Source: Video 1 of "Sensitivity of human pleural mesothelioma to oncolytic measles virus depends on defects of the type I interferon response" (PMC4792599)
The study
The authors expose 22 human malignant pleural mesothelioma cell lines, established from patients' pleural effusions, and several healthy primary human cell types to the attenuated Schwarz vaccine strain of measles virus. They compare infection, viral replication and cell survival, and examine the CD46 receptor and interferon responses.

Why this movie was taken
It is one of a set filming individual cultures after infection. From file order this is probably the tumour line Meso4, but the file has no caption and no cell name in the frames; Meso52 (Video 2) is the main alternative. Cells were seeded in 24-well plates the day before and infected with virus encoding eGFP at MOI 1. Single panel: grey transmitted light, 10x objective; eGFP (green) reports viral gene expression in infected cells. The printed clock runs from 00:00 to 004:16:30, read as days:hours:minutes (about 112.5 h), with about 30 min per frame. No scale bar.

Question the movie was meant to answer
Does the virus replicate in these cells, and what happens to the cells over several days?

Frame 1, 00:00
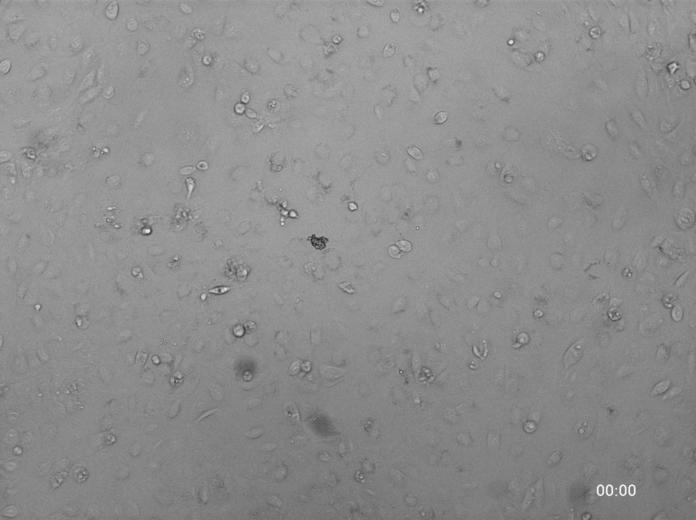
The system is a culture of human tumour cells, probably the mesothelioma line Meso4, meeting a vaccine strain of measles virus. The Schwarz strain can enter through CD46, a complement regulator found on nearly all human nucleated cells: viral H protein binds the receptor and F protein fuses the envelope with the plasma membrane. The viral polymerase then transcribes and copies the RNA genome in the cytoplasm, producing eGFP alongside viral proteins. In other permissive cultures, H and F on an infected cell's surface also fuse it with its neighbours into syncytia, whereas a working type I interferon response can stop the virus early. The movie asks which of these outcomes prevails, and whether the cells survive.

At clock 00:00 no cell shows eGFP, so viral gene expression has not reached a detectable level; entry itself would be invisible here. Most cells are attached and show as low-contrast ovals or spindles, but their thin margins are out of focus, so neither contact between neighbours nor the number of nuclei per cell can be judged. Scattered round, refractile cells may be dividing, loosely attached or dying, and granular clumps are probably dead cells and debris. With so little time since infection, this damage more likely comes from seeding and ordinary turnover than from the virus.

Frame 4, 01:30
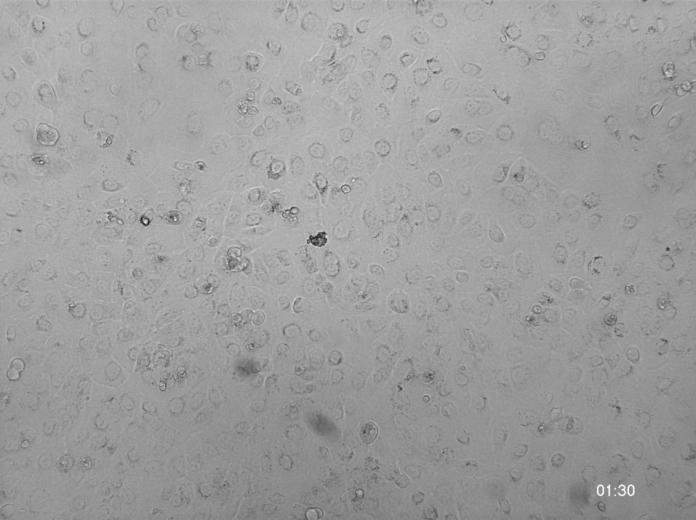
The tumour cells are still behaving as an adherent, dividing culture, with no visible sign of infection. A rounded cell near the left edge becomes a two-lobed pair between 01:00 and 01:30, and another, in the lower right, does the same between 00:30 and 01:00, as expected of cytokinesis. A closely apposed rounded pair elsewhere loses its refractile outline within the first half hour, probably daughters re-spreading after division, and a teardrop-shaped cell gradually flattens.

Broad, thin margins now surround many ovals, so many ovals are probably the thicker nuclear regions, ringed by granular organelles, of larger cells that touch their neighbours. A focus change reveals much of this, so it does not measure how far the cells spread.

One unusually broad cell in the upper right already holds a tight cluster of at least three pale oval nuclei. This is too early for newly made H and F to have fused neighbours, so it is probably a pre-existing multinucleate tumour cell; such giant cells, often with multiple nuclei, are known in tumour-derived lines (PMC5923373).

No eGFP is visible at 01:30. Detectable reporter usually takes many hours, because entry must be followed by transcription, translation and fluorophore maturation, so its absence does not yet indicate resistance.

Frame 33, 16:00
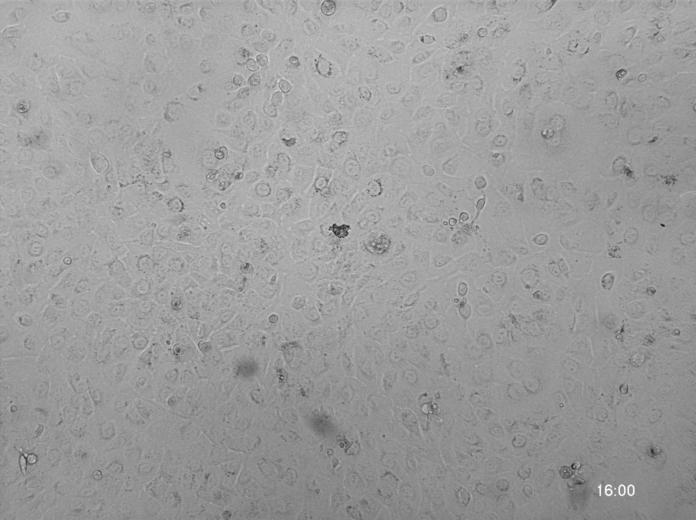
The tumour cells keep moving and dividing as a living layer, while the virus remains below detectable expression: no cell shows eGFP at 16:00. Divisions are visible directly: above and to the right of the dense central clump, a large, smooth round cell present at 04:00 is a two-lobed pair at 04:30, and another, below and to the right of the clump, rounds at 05:30 and is a pair at 06:00. The layer stays attached, with no widespread loss.

One cell beside the dense clump narrows at 08:00 to 09:00, rounds up by 11:00 and is still rounded and filled with coarse vacuoles at 16:00, too long for ordinary mitosis. It is probably stressed, dying or loaded with engulfed debris, and nothing ties this to infection.

The multinucleate cell in the upper right keeps its cluster of at least three nuclei inside one broad, clear cytoplasm, without gaining nuclei in any obvious way. It therefore gives no sign of virus-driven fusion, and I see no new syncytium elsewhere.

In another culture filmed in the same series, eGFP first appears at about 13 h. Cells here could be building up viral RNA and protein unseen, or holding replication down through interferon; this frame cannot separate these.

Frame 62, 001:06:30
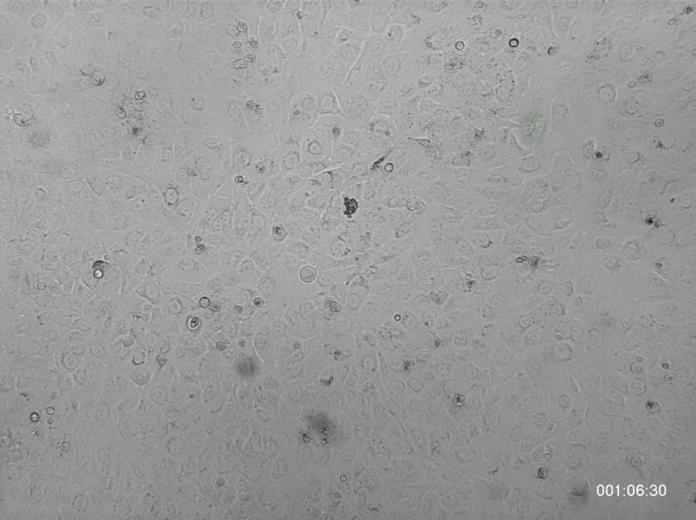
Viral gene expression has now crossed the detection threshold at one site: the large multinucleate cell in the upper right turns faintly eGFP-positive, with a trace at 29 h and steady signal from 30 h. Virus entered there, and its polymerase is transcribing the genome. The mottled look comes partly from the cluster of at least three nuclei at its centre. That cluster was present in the first hours, long before eGFP, and has stayed together in one crawling cell, so it is not good evidence of a virus-made syncytium. Its large surface may simply have caught more virus, or its physiology may be more permissive; both are guesses.

At MOI 1, Poisson statistics would predict about 63% of cells infected if the titre applied fully to this line. A single visible site therefore suggests inefficient entry, slow expression or interferon restraint in most cells, though many could simply remain too dim.

The surrounding layer stays attached and proliferating: a two-lobed pair at 28 h and large, pale round cells at 28 and 30.5 h fit division. The vacuolated cell beside the clump has lost its rounded outline and its granules have scattered, probably through disintegration. It showed no eGFP, so the virus is not implicated.

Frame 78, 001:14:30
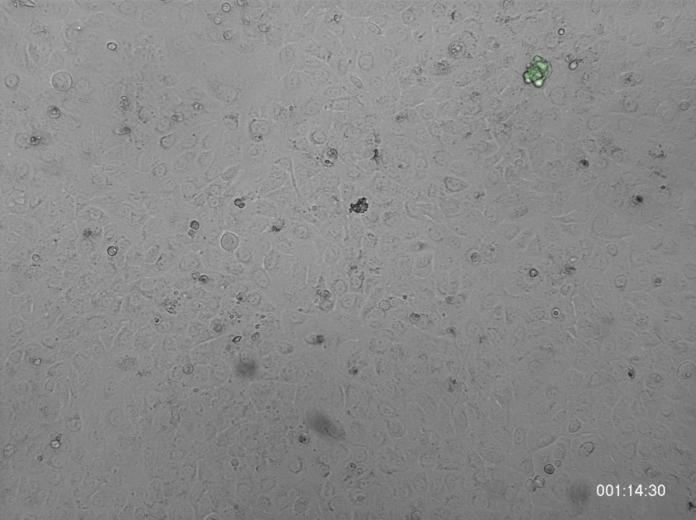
The infected multinucleate cell goes from spread and motile to apparently dying within about 8 h. Between 30.5 and 33 h its faint eGFP moves by more than a cell width, nuclei and all, so it is still crawling. It then contracts abruptly: it is a sharply edged oval at 33.5 h, rounded by 34 to 34.5 h, and carries lobes from 36.5 h that persist at 38.5 h. Mitotic rounding seems unlikely after 4 h without re-spreading. The lobes fit apoptotic blebbing, in which actomyosin contraction drives membrane outward, and retained eGFP suggests the membrane has not fully ruptured.

The displayed eGFP total rises about four- to fivefold between 32 and 35.5 h. This need not mean faster viral expression, because contraction also gathers thin cytoplasm, too dim to register, into one thick body. That body is about one and a half times as wide as nearby round mitotic cells, as expected of a cell that was multinucleate before it turned positive.

Infection probably contributes to this death, but one case cannot prove it. No neighbour shows eGFP. Elsewhere a round cell below the dense clump splits into a pair at 31 h, so the surrounding layer is still dividing.

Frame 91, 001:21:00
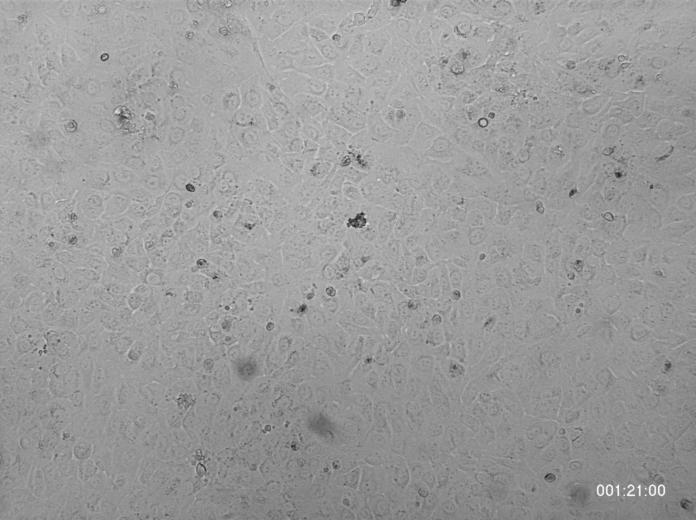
The infected multinucleate cell has now probably died completely. Its lobed body still holds eGFP at 39.5 h, but by 40 h no signal remains and a flattened, granular remnant without sharp borders occupies the same site. Soluble eGFP leaks out quickly once the plasma membrane ruptures, so this sequence fits apoptotic blebbing followed by secondary necrosis, common in cultures without professional phagocytes to clear corpses. A lapse in the fluorescence channel could also remove the signal, but would not explain the body collapsing in the same half hour. The remnant drifts to the upper edge by 44 h and is out of view by 44.5 h, so it was probably loosely attached.

No other cell shows eGFP by 45 h, so this infection has not visibly spread, although low-level transfer could remain undetected.

The smooth round cell left of the dense clump divides: it is a two-lobed pair at 39 h and its halves flatten by 40.5 h. On the opposite side of the field from the remnant, a new blebbed cluster appears by 44 h without eGFP, so it could be ordinary turnover or infection below detection. The surrounding layer remains attached.

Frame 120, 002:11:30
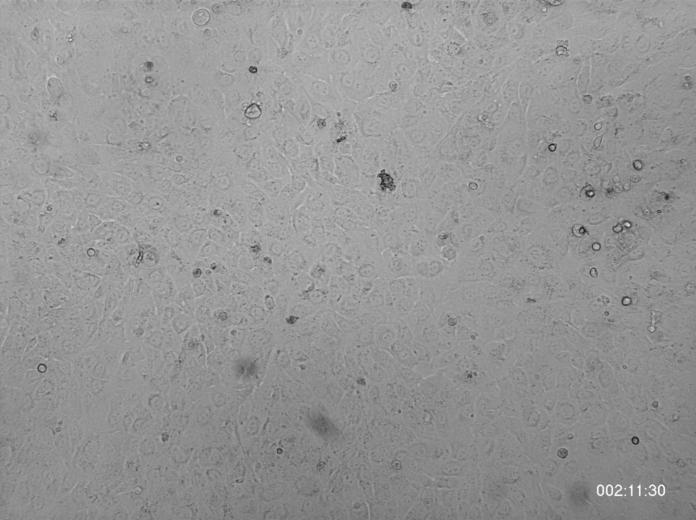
Nearly 60 h after infection the tumour layer remains attached and apparently dividing, and no cell shows eGFP. The first infection has therefore left no detectable second wave. In permissive cultures syncytia would often be spreading by now, so entry may be inefficient or interferon may be restraining replication; the movie cannot separate these. Large, pale ovals at 52 h are gone by 54.5 h, consistent with mitotic rounding and re-spreading.

One smooth round cell left of and above the dense clump behaves differently. It appears by 50 h, stays round through 57 h, then has an irregular, angular outline at 59.5 h. This is too long for ordinary mitosis and would fit mitotic arrest ending in death, though a swollen dying cell is also possible.

Toward the right edge, refractile round bodies accumulate from about 50 h, suggesting local death or collection of loose corpses. Without eGFP, neither is attributable to infection. The blebbed cluster noted earlier largely disperses by 52 h.

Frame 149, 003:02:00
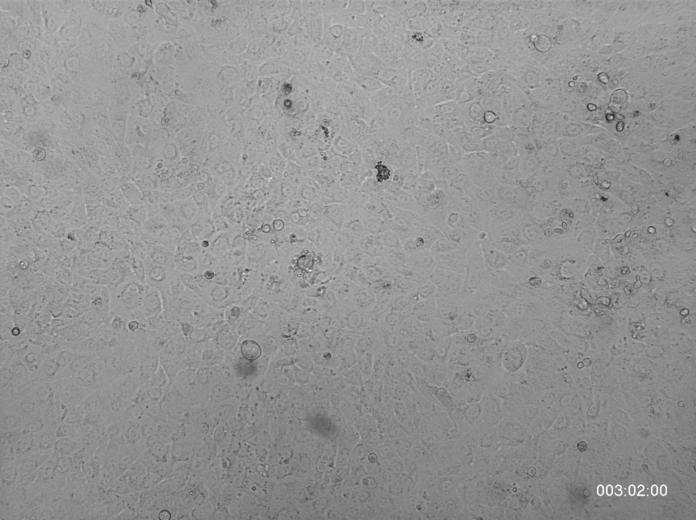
Individual tumour cells are dying while the layer around them stays attached, and at 74 h still no cell shows eGFP. The long-rounded cell above and left of the dense clump now looks dead: its interior wrinkles by 62 h and it shrinks to a granular remnant by 67 h, which supports the earlier reading of arrest or swelling ending in death.

Two more deaths follow below and left of the clump. A cluster of blebs appears by 69 h, near where a small bright round body lay at 67 h, and scatters into granules by 71.5 h. Lower down, a large cell is smoothly round at 69 and 71.5 h, then ringed by blebs at 74 h. Rounding followed by blebbing fits apoptosis, perhaps during a failed mitosis.

Toward the right edge, clusters of vesicles suggest continuing local breakdown. Without eGFP or syncytia, crowding, depleted medium or ordinary turnover could explain these deaths as well as undetected infection. Large pale ovals at 74 h are probably dividing cells, so proliferation may be replacing losses.

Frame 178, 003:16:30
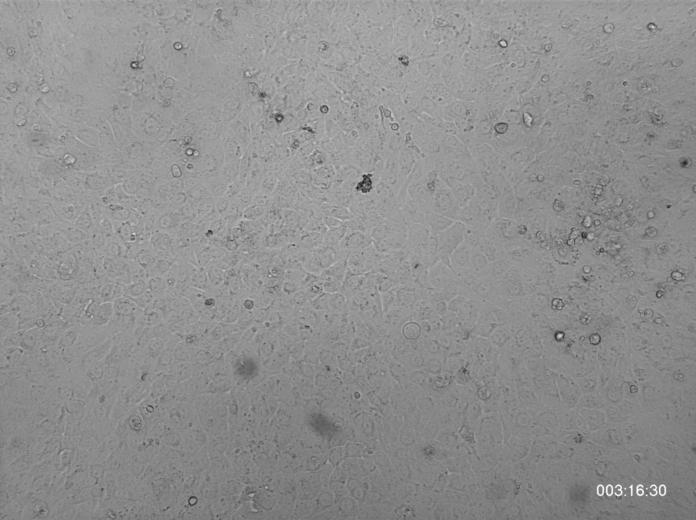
The tumour layer keeps dividing while single cells are lost, and at 88.5 h no cell shows eGFP. In the lower half, a large smooth round cell present at 74 h splits into two unequal lobes at 74.5 h and merges into the layer by 75 h, and a neighbour above it forms a two-lobed pair at 75 h. This fits cytokinesis and re-spreading. New pale round cells appear later, including one at 88.5 h. Divisions and deaths are not counted here, so the attached layer shows only that losses have not outrun renewal enough to open it.

The cell ringed by blebs at 74 h now completes its death. By 74.5 h it is a ragged, collapsed body, and it stays narrow and irregular, with pointed projections, through 79 to 82 h. The points are probably retraction fibres or scraps pulled by the neighbours crawling against it, since it never regains a smooth outline or spreads. It is a granular mound at 83.5 h and no distinct body remains by 88.5 h. Rounding, blebbing and collapse in that order fit apoptosis, though nothing here marks caspase activity.

Toward the right edge, refractile bodies and vesicles persist and regroup, so death there probably continues, mixed with drifting corpses. With no visible syncytium, any productive infection remains below detection.

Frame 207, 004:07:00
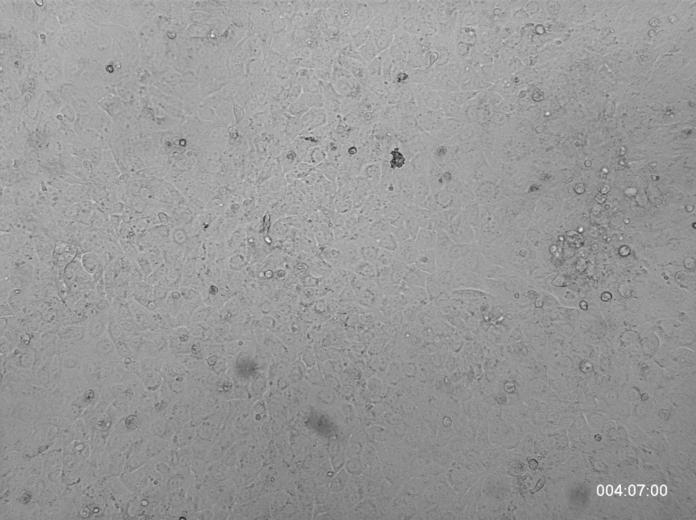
The tumour cells still form an attached, mobile and dividing layer at 103 h, with scattered deaths but no eGFP or recognisable syncytium. The large, pale round cell in the lower half at 88.5 h is pinched into two lobes at 89 h and merges into the layer by 89.5 h, as in cytokinesis followed by re-spreading. The dense clump shifts by a few cell widths, probably carried by crawling cells beneath it.

Cell loss remains local. Below the clump, a cell contracts into an irregular refractile body at 93 to 93.5 h and breaks into scattered granules from 94 h, probably by disintegrating. Toward the right edge, a large, rounded, vesicle-filled body at 96.5 to 98 h breaks up by 99 h, and a loose cluster occupies the area at 103 h, consistent with fragmentation, though drifting corpses may contribute. A narrow refractile cell newly visible left of and below the clump at 103 h may be retracting.

More than 60 h after the only visible infected cell lost its eGFP, no second wave has appeared. This argues against efficient spread here, but cannot separate poor entry from interferon restraint.

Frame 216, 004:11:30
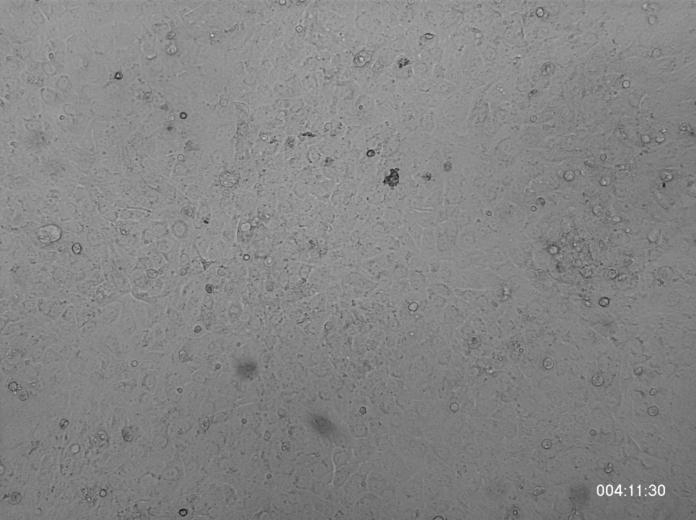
Individual tumour cells are failing in several separate places while the layer around them holds, and at 107.5 h no cell shows eGFP. The narrow refractile cell left of and below the dense clump was probably dying, as suspected. By 104 h it has become a chain of small round bodies, and a thin-walled swelling lies beside them at 106 to 107 h.

To the left of the clump, a smooth round cell appears between 104 and 104.5 h, sprouts points by 105 h and has a rough, granular rim by 107.5 h. Above the clump, another rounds sharply at 104.5 h, distorts within half an hour and then pales. These could be abnormal exits from mitosis, or dying cells swelling as they lose volume control. Near the left edge, a large vesicle-filled cell stays round from 104 h, too long for easy mitosis.

The right-hand cluster loosens further. Late crowding or exhausted medium could stress cells in this scattered way, though infection below detection remains possible.

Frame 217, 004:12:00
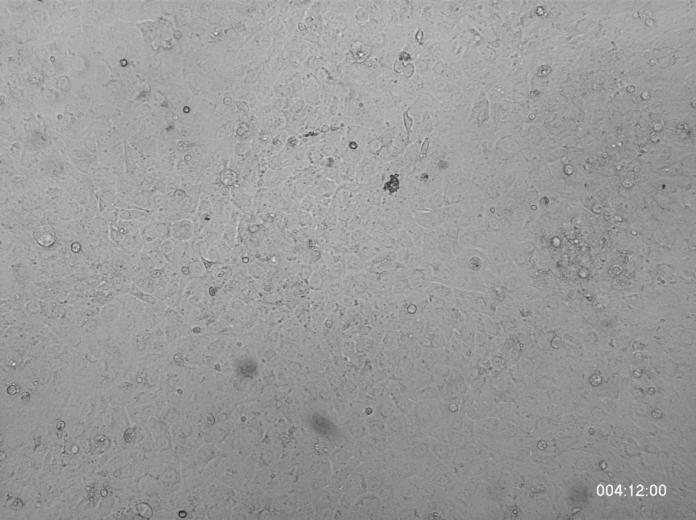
Cells in the layer are still changing shape at 108 h, and no cell shows eGFP, so there is again no detectable viral expression. The cell to the left of the dense clump, rough-rimmed at 107.5 h, now has a clearer round body with fine spikes radiating from it. These are probably retraction fibres, thin actin-containing tethers left at old adhesion sites as a cell pulls inward. They would mean that it is still anchored and contracting, which makes simple swelling and rupture less likely, but mitosis and early death both remain possible.

Above and to the right of the clump, two narrow cells with sharp outlines appear, one drawn out into long points, as if losing spread contacts. Farther up, a pale two-lobed body appears beneath a small dark aggregate; it could be a dividing cell or membrane blisters on a dying one. A slight focus shift may exaggerate these appearances. The vesicle-filled cell near the left edge remains round, and the surrounding layer stays attached, without a recognisable syncytium.

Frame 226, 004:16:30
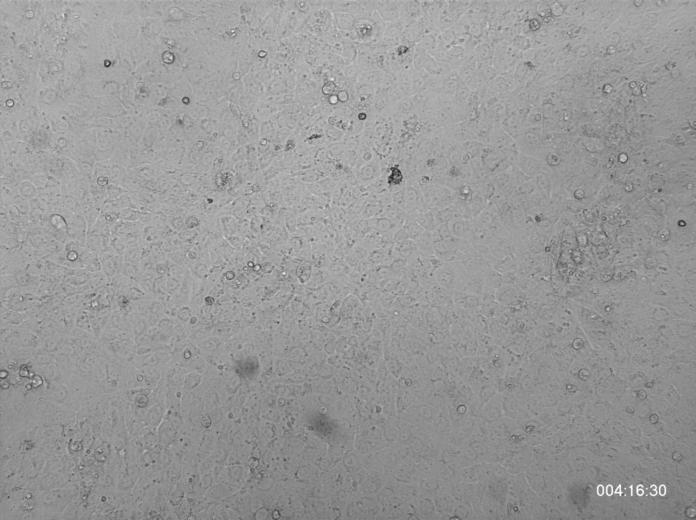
The tumour cells end the movie as a surviving layer with scattered deaths. The cell left of the dense clump was probably dying rather than dividing: still round and spiked at 109 h, it turns coarse by 109.5 h, then collapses into a granular mound by 110 h that persists at 112.5 h. Retraction followed by fragmentation fits apoptosis, though the mechanism is unproven. The long-pointed cell above the clump gives way to a round body by 109 h, and beaded debris lies nearby from 109.5 h, probably its remains.

Toward the right edge, cells in the loosened patch become narrow and sharply outlined from 110 h, perhaps contracting together. Smooth round bodies newly evident above the clump at 112.5 h could be blebs or drifting corpses.

No cell shows eGFP at 112.5 h. Viral gene expression was therefore detectable in one cell, already multinucleate in the first hours, which probably died without visible spread or any sign of forming a new syncytium. In another culture of the same series, eGFP fills most cells by 60 h and the layer is largely destroyed by 112.5 h, so this kind of recording can show spread when it happens. Late deaths here cannot be assigned to virus without an uninfected control, and poor entry, interferon restraint and expression below detection all remain possible.

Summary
Attenuated measles virus must enter a tumour cell, probably through CD46, then transcribe its RNA genome, producing eGFP and the H and F proteins that can fuse neighbours. Interferon signalling can interrupt replication and spread. Here the cells kept moving and dividing: round cells split into two-lobed pairs at, for example, 01:30, 04:30, 31, 39, 74.5 and 89 h.

Viral expression became visible in one cell, with a trace at 29 h and steady signal from 30 h. This was a large cell with at least three clustered nuclei, and it already had them in the first hours, too early for newly made viral proteins to have fused it. It crawled, contracted and rounded at 33.5 to 34.5 h, developed lobes from 36.5 h and lost all eGFP between 39.5 and 40 h as its body collapsed. This fits apoptosis followed by membrane rupture. No second infected cell appeared by 112.5 h, and no new syncytium was recognisable.

Other cells rounded, blebbed or fragmented without eGFP, notably at 62–83 h and 104–110 h, and toward the right edge from about 50 h. The layer nevertheless stayed attached, so losses remained local.

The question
The movie answers partly. The frame at 001:06:30 shows viral gene expression in one multinucleate cell, and the frames to 001:16:00 show that cell probably dying. Reporter expression does not prove that infectious progeny formed. Frames at 002:11:30, 004:07:00 and 004:16:30 show no eGFP and an attached layer, so productive spread and widespread killing are not visible at MOI 1. The recording method would probably have shown them: in another culture of the same series most cells are eGFP-positive by 60 h and the layer is largely destroyed by 112.5 h.

Survival of most cells is well supported in this field, but slowed growth cannot be excluded. Without an uninfected control, scattered deaths cannot be assigned to virus. In the 22-line panel, seven mesothelioma lines resisted this virus through a working type I interferon response (PMC8266377). That makes interferon restraint a plausible reading here, but the cell line is unconfirmed and the movie itself cannot separate it from poor entry or dim expression.

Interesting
1. The only visibly infected cell was a multinucleate giant, and it died without visible transfer to neighbours. Its large surface may have caught more virus, or its abnormal state may have weakened its antiviral response; tumour-derived lines are known to contain such giant cells (PMC5923373). I am confident that it was multinucleate before eGFP, but one case leaves the reason open. Scoring viral N protein against nuclear number and CD46 per cell, with and without JAK inhibition, would test this.

2. Death toward the right edge recurred in one patch from about 50 h to the end. Local crowding, signals from dying cells or undetected infection could sustain it. I am moderately confident that it is focal, though drifting corpses contribute. Mock-infected wells with caspase reporters and viral RNA in situ hybridisation would test this.

3. Some eGFP-negative cells stayed round too long for ordinary mitosis and then died: one was round from 49.5 h to 58 h and granular by 67 h, and another was round from about 67.5 to 73 h, ringed by blebs at 73.5 h and a ragged body from 74.5 h. Failed mitosis is possible, but confidence is low without visible chromosomes. Histone-labelled nuclei filmed with and without virus would test it.

